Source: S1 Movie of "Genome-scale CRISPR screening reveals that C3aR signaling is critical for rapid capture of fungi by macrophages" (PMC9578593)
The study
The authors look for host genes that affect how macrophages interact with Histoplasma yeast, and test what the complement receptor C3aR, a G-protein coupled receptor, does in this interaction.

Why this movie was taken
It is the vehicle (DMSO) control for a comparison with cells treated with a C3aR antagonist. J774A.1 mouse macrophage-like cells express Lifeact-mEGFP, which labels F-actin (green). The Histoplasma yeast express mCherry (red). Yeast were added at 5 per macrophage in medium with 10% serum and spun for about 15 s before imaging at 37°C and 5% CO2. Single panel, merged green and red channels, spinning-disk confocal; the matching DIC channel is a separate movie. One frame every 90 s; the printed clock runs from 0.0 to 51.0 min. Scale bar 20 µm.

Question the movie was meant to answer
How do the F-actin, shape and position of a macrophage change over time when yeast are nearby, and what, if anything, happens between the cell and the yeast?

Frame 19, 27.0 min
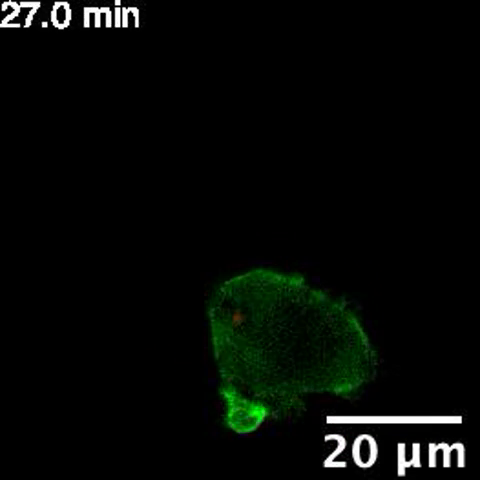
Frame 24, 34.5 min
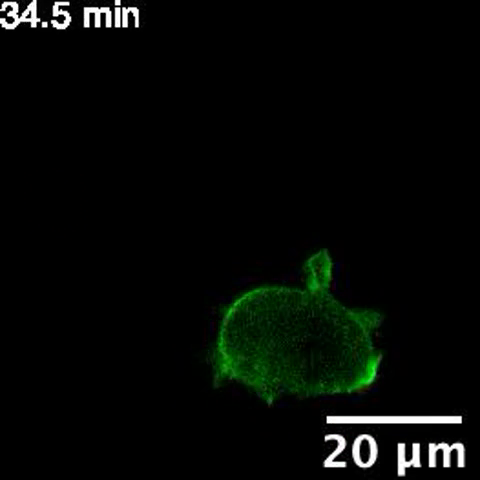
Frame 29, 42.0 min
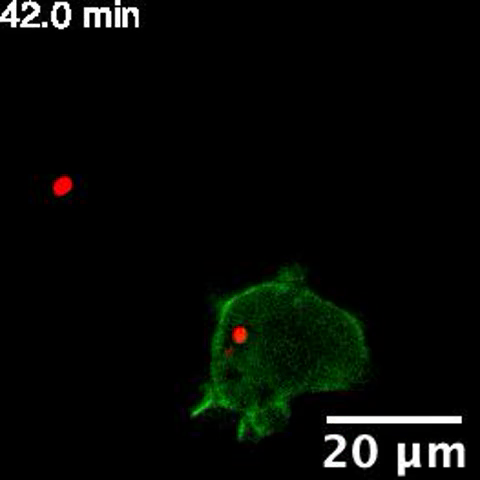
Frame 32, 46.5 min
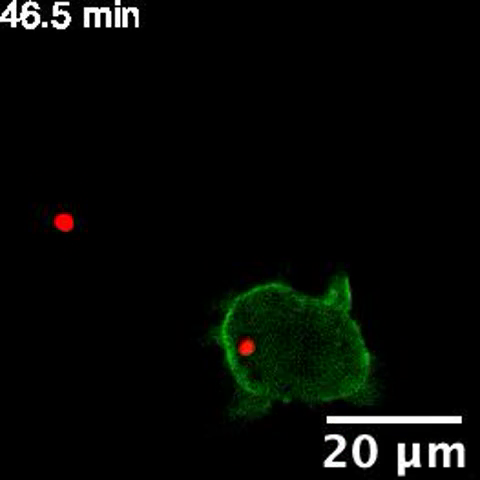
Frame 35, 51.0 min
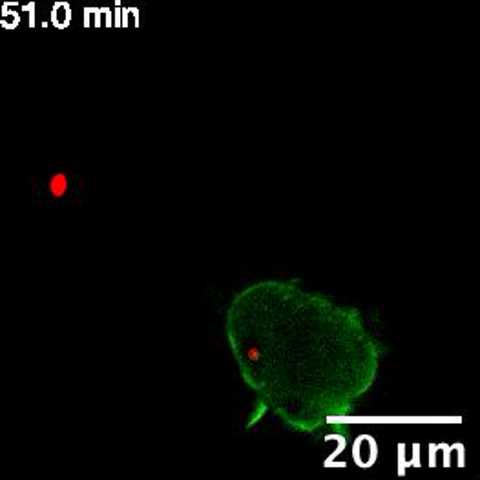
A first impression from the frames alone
After capture, the macrophage does not pursue a second yeast at a distance close to that which preceded the first pursuit. Seen: the first cluster lay about 22 µm from the cell at the start and was reached by 9.0 min. From 36.0 to 51.0 min a yeast about 21 to 30 µm away evokes no lasting front and no advance; only a short-lived blade leans toward it. Inference: desensitized GPCR, saturated or consumed complement, internalized receptors, satiation, or a weaker cue from one yeast than from a cluster could all explain it. The first approach could also have been partly fortuitous.

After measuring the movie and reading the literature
Fed macrophage does not chase second yeast
In one macrophage out of one, the cell ate a small yeast cluster, rounded up, and then did not move towards a second yeast that sank into view about 24 µm away and was watched for 15 minutes; because it had already slowed and rounded before that yeast arrived and there is no unfed cell to compare, the movie cannot say whether having eaten is the reason.

The test this claim needs, fed against unfed vehicle cells facing matched yeast at the same time, cannot be run on these files. What follows is one cell, one captured cluster and one ignored yeast.

The observation holds. The nearest yeast of the first cluster lay 22.1 µm from the cell edge, and the gap fell to 4.0 µm by 7.5 min. The cell advanced at 1.5 µm/min, nearly straight, with its F-actin peak within 14° of the yeast from 3.0 min. After capture it lost this polarity and rounded. From 36.0 to 51.0 min a single yeast sat 21-29 µm away. The cell did not approach (-0.12 µm/min), and the F-actin facing the yeast was what an even spread would give, ranking 15th-17th of 36 directions. One blade pointed at the yeast at 36.0-37.5 min. At most 1 of 7 comparable protrusions did so, hence it proves little.

The matching DIC adds what the first reader could not see. The second yeast was an out-of-focus blob at 34.5 min and had just sunk into the field. The macrophage was already round and slow from about 28.5 min, so its state was not a response to this yeast. Evidence also runs the other way: actin on the yeast's side rose from 0.18 to 0.26 after landing, and movement rose slightly, so a weak response is possible.

Cause is untested. Selection and ordinary variation are enough: the movie was chosen for its capture, the targets differ in number and distance, and capture across 24 µm in 15 min needs about 0.027 µm/s, slower than which lie roughly a quarter of vehicle captures in Fig 6C by eye. J774 migration towards Candida is known to decline over the hour. An effect of feeding fits the early rounding equally well. Desensitisation of C3aR is known in transfected cells, but receptor enrichment on yeast phagosomes has faded by 30 min and nothing here measures receptor state. A study with contact targets predicts recovery once the first extension ends. A weaker cue or consumed complement also remains.

The paper does not discuss this interval in the passages read. Fig 6A stops at 10.5 min and its tracks come from macrophages that capture yeast. None of the three other movies supplies a control.

Verdict: a real single-cell non-event of low interest. It would matter only if the authors' other fields showed fed cells ignoring yeast that unfed cells pursue at the same clock time.

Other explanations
1. Weaker cue (one yeast, slightly farther, just settled and drifting, or serum complement partly consumed), about 20%. For: one yeast against a cluster is seen; the paper shows the serum activity can be removed by zymosan; in S11E thioglycollate macrophages with FBS take up Hc fastest in the first 15 min, then slow, which fits this or rival 2. Against: consumption at this dose is untested; S3 cannot test it, its receptor being blocked.
2. After-feeding effect on the cell (C3aR desensitisation or internalisation, or lasting loss of polarity), about 20%. For: F-actin on the target side fell from 0.4-0.5 to about 0.2 after capture; C3aR is enriched on early Hc phagosomes; C3a desensitises and internalises C3aR in transfected mast-type cells. Against: C3aR enrichment on phagosomes is down to bead-like levels by 30 min; Fig 5 still shows plasma-membrane C3aR at 30 min; no receptor or calcium readout and no unfed control; the small rise in facing actin after the yeast landed argues against complete insensitivity.
3. First approach partly fortuitous: a contributor. For: left-side ruffles present at 0.0 min. Against: actin swung from 78-119° off to within 14° and stayed.
4. Imaging artefact (out-of-plane front, drift, bleaching), about 5%. DIC shows no hidden front and ruffles stay visible; drift untested.

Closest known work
Nearest: PMC5715939 (opened in passages). J774.1 with Candida: migration is greatest early and gradually decreases over 1 h for every strain, cause left open. Same: cell line family, 90 s tracking, early-high activity. Differs: population averages, Candida, not sorted by prior uptake. What is left as new: only one cell's non-pursuit of a second Histoplasma yeast after capture.
PMC13117700 (opened in passages): J774.2 with sequential IgG microneedles; response to the second is held back until the first extension ends. Differs: contact targets, and here about 25 min had passed since capture, so it would predict recovery.
PMC3305454 (opened in passages): J774.1 homes on a Candida cell from more than 15 µm; resembles the first pursuit.
PMC9589029 (opened in passages): only a proportion of macrophages show early enhanced kinesis.
PMC3471852 (opened in passages): C3aR desensitisation and internalisation in transfected cells, not macrophage pursuit.
PMC4912690 (abstract only): corpse engulfment primes Drosophila macrophages, the opposite direction.

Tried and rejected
The blade as a directed response: at most 1 of 7 comparable two-frame protrusions pointed at the yeast, 0 of 6 at a lower threshold. S3/S4 as a control for late single yeasts: receptor blocked and main target at 4-10 µm; its later path is affected by segmentation jumps. Stage drift from fixed DIC specks: no usable set. A third threshold: failed for late frames. Receptor trapping in the phagosome as the cause: Fig 5D enrichment has faded by 30 min. Searches for satiation, post-uptake arrest and sequential targets found no direct test of fed against unfed macrophages pursuing distant fungi; they cover titles and abstracts only.

